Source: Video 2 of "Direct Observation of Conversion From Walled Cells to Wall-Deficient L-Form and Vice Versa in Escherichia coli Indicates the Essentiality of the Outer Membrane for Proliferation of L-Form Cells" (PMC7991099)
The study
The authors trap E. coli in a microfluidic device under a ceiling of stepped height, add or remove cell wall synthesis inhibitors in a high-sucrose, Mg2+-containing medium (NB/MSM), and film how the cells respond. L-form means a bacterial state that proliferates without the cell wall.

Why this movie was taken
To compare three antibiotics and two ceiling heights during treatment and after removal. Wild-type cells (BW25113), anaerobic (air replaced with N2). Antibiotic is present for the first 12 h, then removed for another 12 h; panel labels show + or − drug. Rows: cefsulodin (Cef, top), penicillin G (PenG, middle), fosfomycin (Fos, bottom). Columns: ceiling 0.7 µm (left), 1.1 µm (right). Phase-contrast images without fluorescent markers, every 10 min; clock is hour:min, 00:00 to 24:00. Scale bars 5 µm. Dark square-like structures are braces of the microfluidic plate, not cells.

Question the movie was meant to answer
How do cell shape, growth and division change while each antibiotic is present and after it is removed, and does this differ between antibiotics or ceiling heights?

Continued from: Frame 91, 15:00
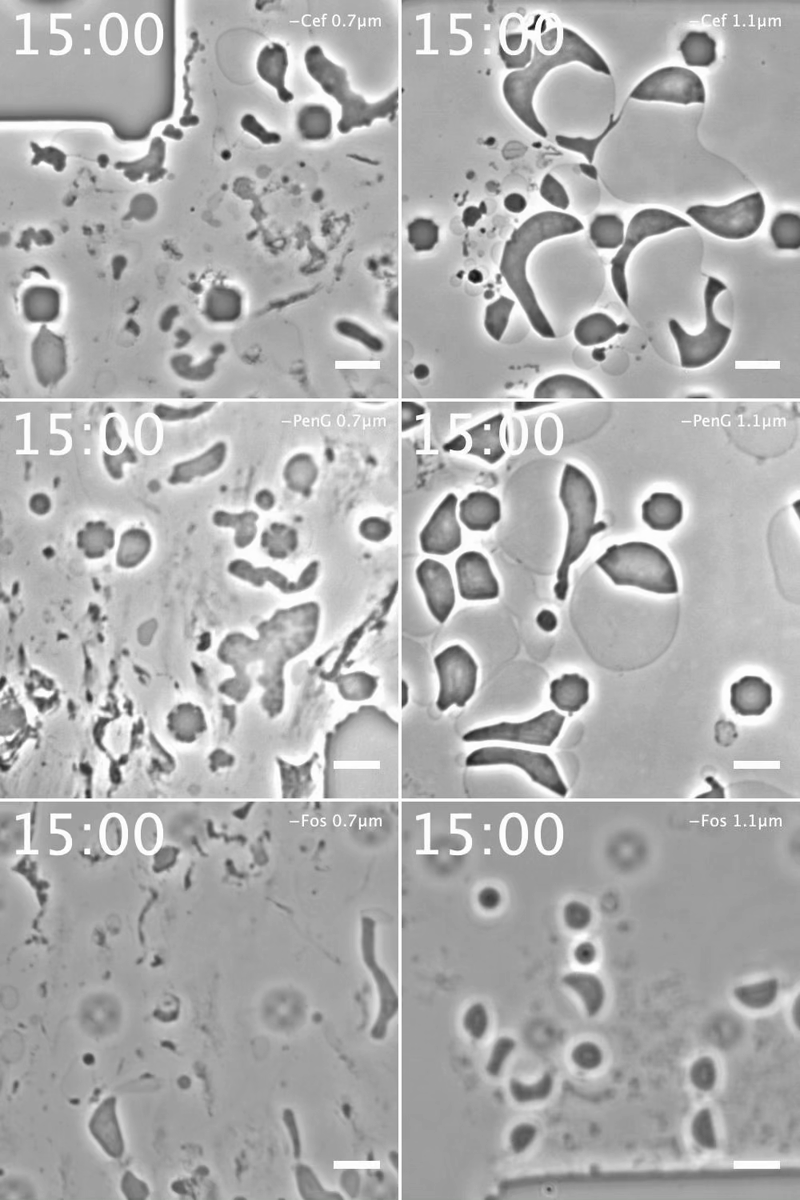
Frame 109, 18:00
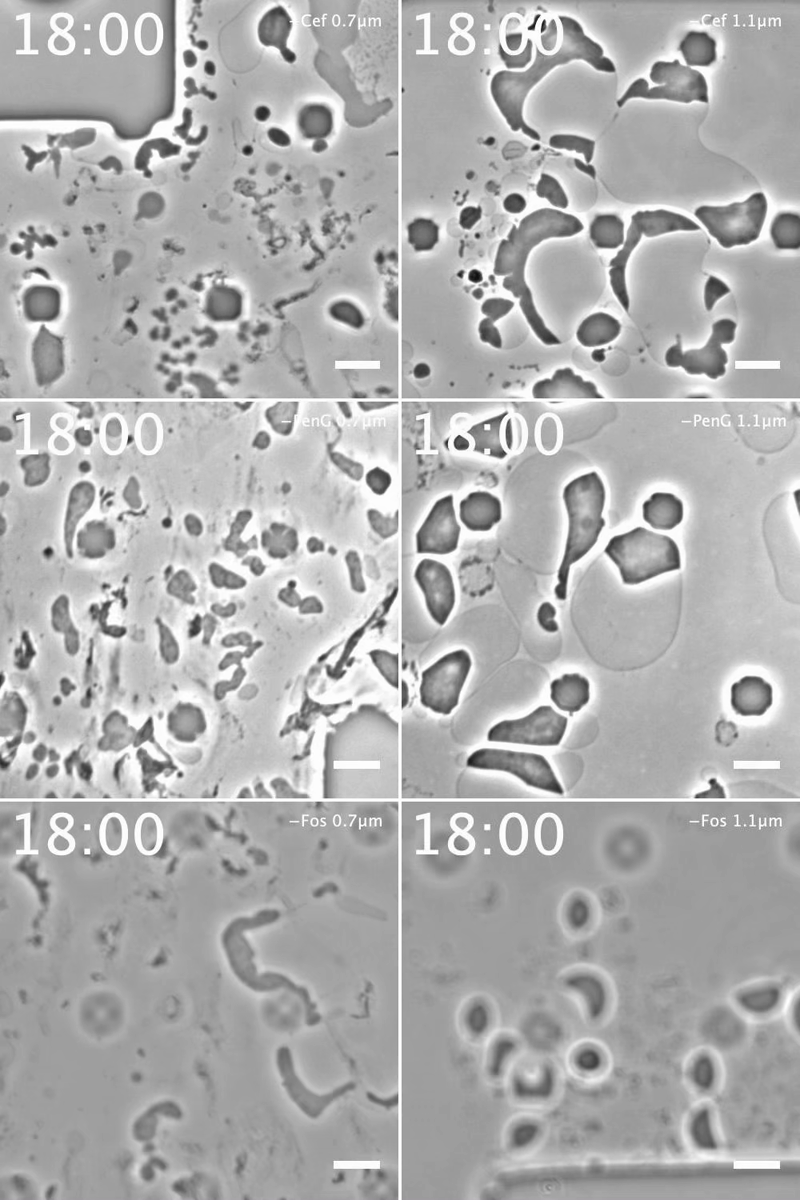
Small-body formation now dominates recovery at 0.7 µm, still without rods. In penicillin G, the broad, lobed cell branches, thins and by 16:00 is probably two long bodies with beads between them; by 18:00 compact pieces occupy much of the field. Near a cefsulodin brace, a few lobed bodies become a cluster of small rounded ones. Fosfomycin cells join in: one long cell parts by 15:50 and a small lobed one has pinched off a piece by 17:50. Division machinery may be recovering before rod-shaping does, although soft-membrane scission remains possible. The cefsulodin capsule shortens from 6 to 4 µm and widens after 16:00, weakening the wall-repair reading, and the large cell by its brace becomes a ghost by 17:20.

At 1.1 µm, smooth cefsulodin crescents become notched and lobed from about 16:20, and the lower-right cell strands its arm; a penicillin G cap turns polygonal. Patchy new wall could produce these contours, but that's a guess. One penicillin G cell rounds up, darkens and is gone by 17:10, probably lysed.

Two fosfomycin cells at 1.1 µm flatten into pale discs, by 15:20 and 16:40, which later collapse, as lysed cells would.

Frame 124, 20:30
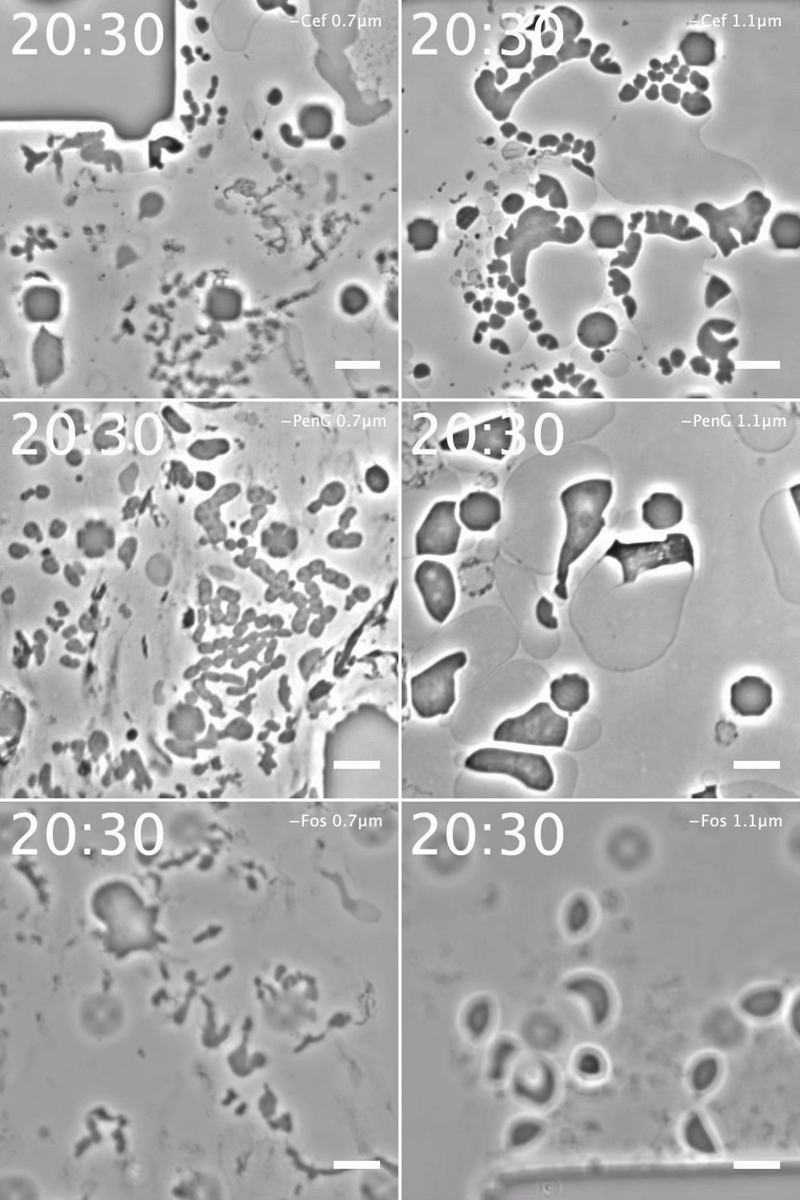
The recovering cells now divide at many sites at once, breaking oversized bodies into small, similar-sized units. At 1.1 µm, the notches on cefsulodin crescents deepen into constrictions: the cap near the upper brace becomes a cluster of rounded cells by 19:40, and larger crescents shed beads along their edges. Because they split almost in place, this favours restored septal wall synthesis, probably FtsZ-guided, over shear, and supports reading the earlier notches as early division sites. In other E. coli L-forms, septal wall synthesis alone turned irregular cells into uniform ovals (PMC11589767).

Penicillin G cells at 0.7 µm go further, multiplying into chains of short, roughly even-width units with repeated constrictions. Rod shape may therefore be returning through successive divisions as new wall accumulates, while incomplete separation keeps daughters linked.

Fosfomycin cells at 0.7 µm scallop along their length by 18:20-18:30 and fragment from 19:00, though one piece swells into a broad, scalloped body. At 1.1 µm, penicillin G cells remain undivided, and one collapses into a dark, angular remnant between 20:20 and 20:30; fosfomycin cells there barely change. Surviving treatment thus doesn't guarantee regaining division.

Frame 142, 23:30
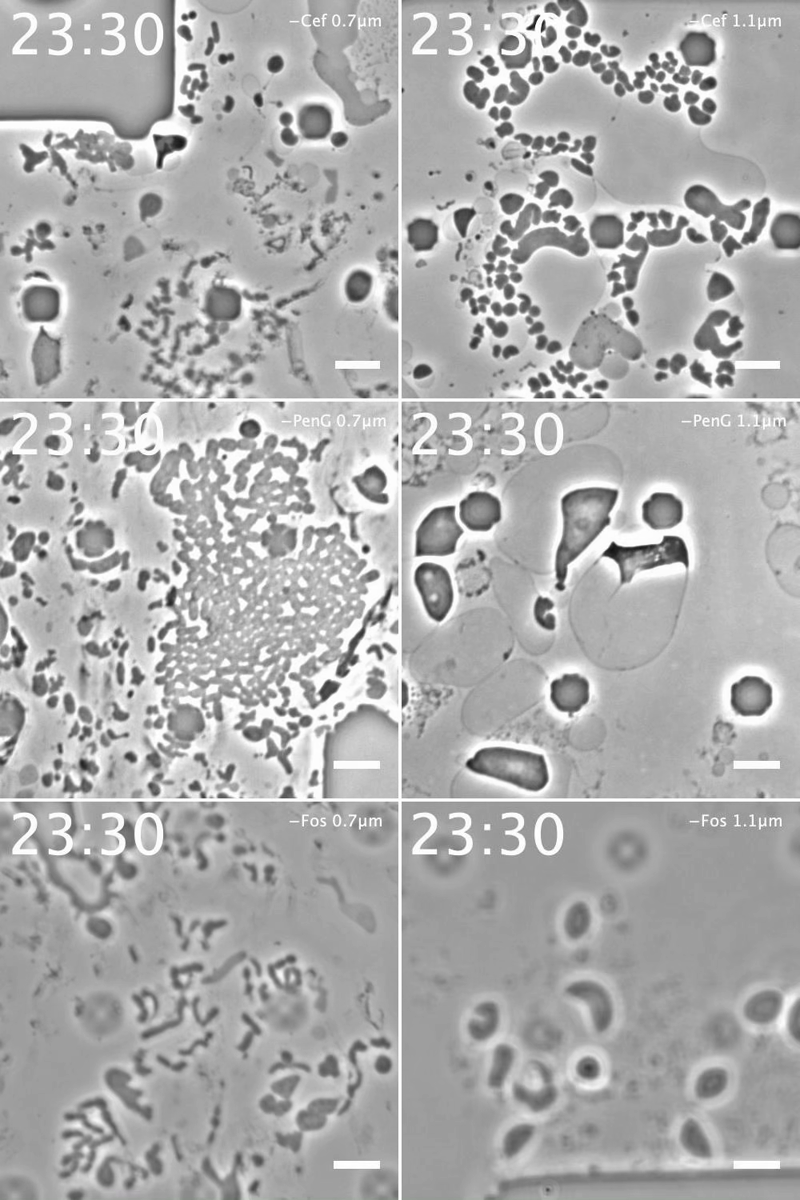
The recovering lineages now divide fast enough to rebuild colonies, most clearly in penicillin G at 0.7 µm. Its linked chains lengthen, fold and fill the gaps between them, becoming a packed sheet of short, evenly sized units by 23:30. Such regular growth favours restored wall synthesis and septation. The sheet's paler centre is probably a phase-contrast effect of crowding, not lysis.

Fosfomycin cells at 0.7 µm come closest to rods: a small W-shaped cell grows narrow fingers by 21:30 and a branched fan by 23:30, while zigzag rod-like chains form nearby. Elongation machinery is probably narrowing successive outgrowths, though broad lobed bodies persist.

Cefsulodin crescents at 1.1 µm keep breaking into rounded cells, but a large, round undivided cell abruptly spreads into a pale ghost between 21:30 and 21:40. Penicillin G cells at 1.1 µm still don't divide: one is lost by 21:50 and two more by 22:50, probably through lysis, as empty sacs or debris remain. Swelling without division thus remains precarious. Most fosfomycin cells there keep their shapes, but one develops a notch by 22:20 that deepens into a cleft by 23:30, possibly a late attempt at division; soft focus limits this reading.

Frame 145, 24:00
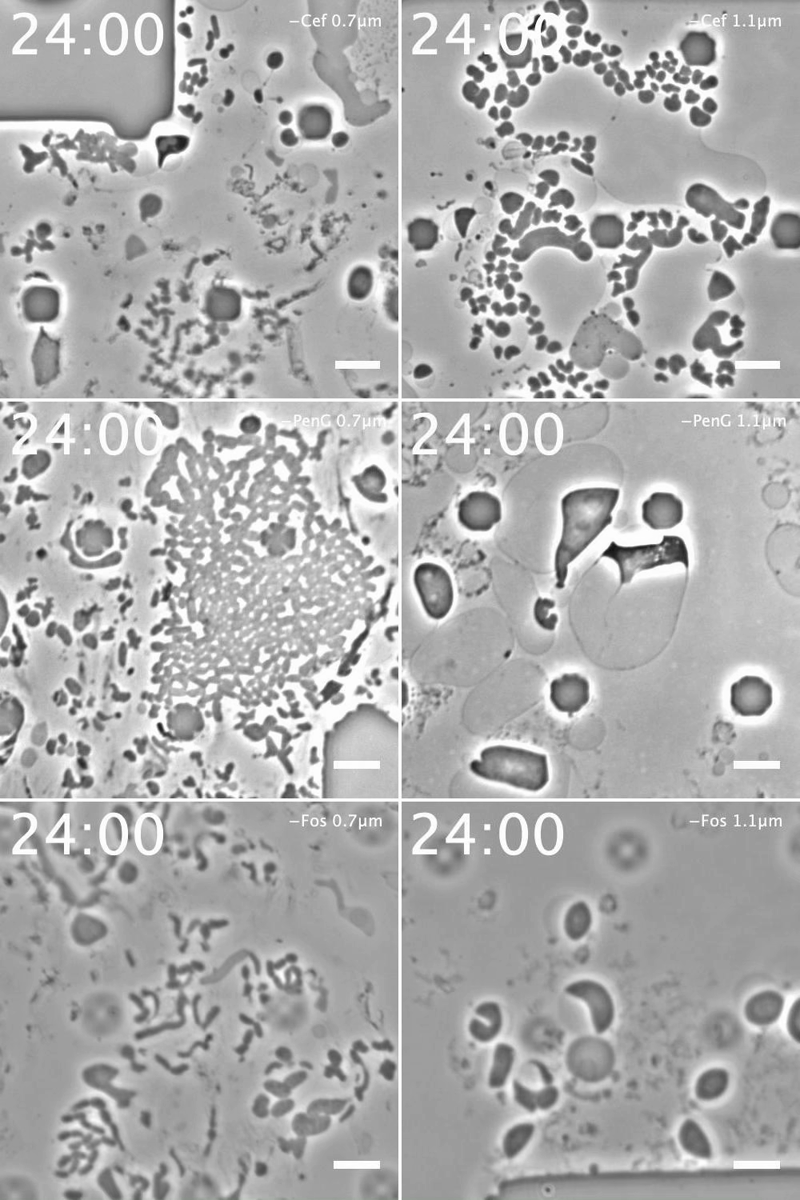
The two outcomes of recovery continue to the end: dividing cells persist as colonies, while swollen, undivided cells keep dying 12 hours after washout. At 1.1 µm, a compact fosfomycin cell turns by 23:40 into a pale disc about twice as wide, probably a lysed cell's flattened envelope. A large penicillin G cell beside a brace is lost between 23:40 and 23:50, probably by the same route. Other fosfomycin cells there may be starting to divide: the cleft in one leaves its halves joined only along one side, and by 24:00 a neighbouring crescent's upper limb has parted from its furrowed body.

At 0.7 µm, penicillin G's sheet of short units shifts its gaps but expands little, and the fosfomycin fan's fingers become longer and wavier, fitting wall-guided elongation. Cefsulodin cells change little.

Cefsulodin cells clearly regained division at both heights, penicillin G cells only at 0.7 µm, and fosfomycin cells at 0.7 µm, with at most a late, slightly defocused start at 1.1 µm. The lower ceiling may help by keeping cells thin and promoting scission into smaller bodies; cefsulodin may spare enough septal synthesis to make this unnecessary. With one field per condition and unequal starting densities, both remain guesses.

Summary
E. coli stays rod-shaped because its peptidoglycan wall resists turgor, and it divides by building a septum at midcell. At 00:00 all six fields held short, dividing rods. Cells lengthened and then bulged, in penicillin G by about 00:50, cefsulodin by 01:20 and most fosfomycin cells by 01:50: growth continued while the wall failed. At 1.1 µm, cefsulodin and penicillin G cells became large crescents around a pale sac, probably expanded periplasm. Fosfomycin cells there rounded up, stayed smaller, and mostly became half-moons or lenses beside smaller sacs by 12:00. At 0.7 µm, cells stretched, branched and broke unevenly, clearest in penicillin G (04:40 to 07:40) and fosfomycin (05:30, 07:50 to 08:10). Lysis accompanied growth throughout.

Drug removal at 12:00 didn't restore rods promptly; at 15:00 cells were still irregular. Small-body formation dominated 0.7 µm recovery by 18:00, and repeated constriction was widespread by 20:30, probably through renewed wall and septum synthesis. By 24:00 penicillin G cells at 0.7 µm had built a packed colony and fosfomycin cells rod-like chains, while many undivided cells at 1.1 µm had died.

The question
The movie answers this partly. Shape and growth are clear: all three drugs abolish rods, and ceiling height alters the result. With penicillin G and fosfomycin, cells at 0.7 µm elongate and split during treatment, whereas those at 1.1 µm swell with little splitting; an isolated penicillin G cell there grew until about 07:40, then levelled off. After removal, cefsulodin cells regain division at both heights (20:30, 24:00). Penicillin G cells visibly do so only at 0.7 µm; fosfomycin cells do so at 0.7 µm, with at most a late start at 1.1 µm (a cleft from 22:20, a crescent parting by 24:00). Recovered units remain short or irregular, and fosfomycin chains at 0.7 µm come closest to rods. The cause of these differences is not shown: there is one field per condition, starting densities differ, cells move through the 0.7 µm fields, fosfomycin fields are often defocused, and no marker reports wall or FtsZ.

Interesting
First, cytoplasm split into separate bodies while one pale sac still enclosed them (penicillin G 0.7 µm, 04:00; cefsulodin 1.1 µm, 10:50 to 11:10). The inner membrane may divide before the outer one. I'm fairly confident of the shared sac, less so of its identity; periplasmic and inner-membrane fluorescent proteins would test it.

Second, cefsulodin crescents at 1.1 µm notched from about 16:20, then split almost in place at many sites by 20:30. Division may recover before rod shape does; in other E. coli L-forms, septal wall synthesis alone produced uniform oval cells (PMC11589767). I'm moderately confident; tagged FtsZ and MreB with fluorescent D-amino acids would show the order here, and FtsZ depletion whether it is required.

Third, penicillin G cells at 0.7 µm appeared to be cut while wrapped around braces or drawn thin (06:50, 10:10), as a fosfomycin cell was by 08:10, although another lost its tail away from any brace (07:50). Mechanical force might assist or substitute for division machinery in wall-deficient cells; whether E. coli L-forms need FtsZ has been disputed, with different answers under cefsulodin and fosfomycin (PMC11589767). I'm moderately confident of the splitting, but not of its cause. Fragments need not be viable: one shed at 13:20 had collapsed by 14:10. Varying flow and brace spacing, with and without FtsZ, and tracking fragments carrying labelled DNA would test this.

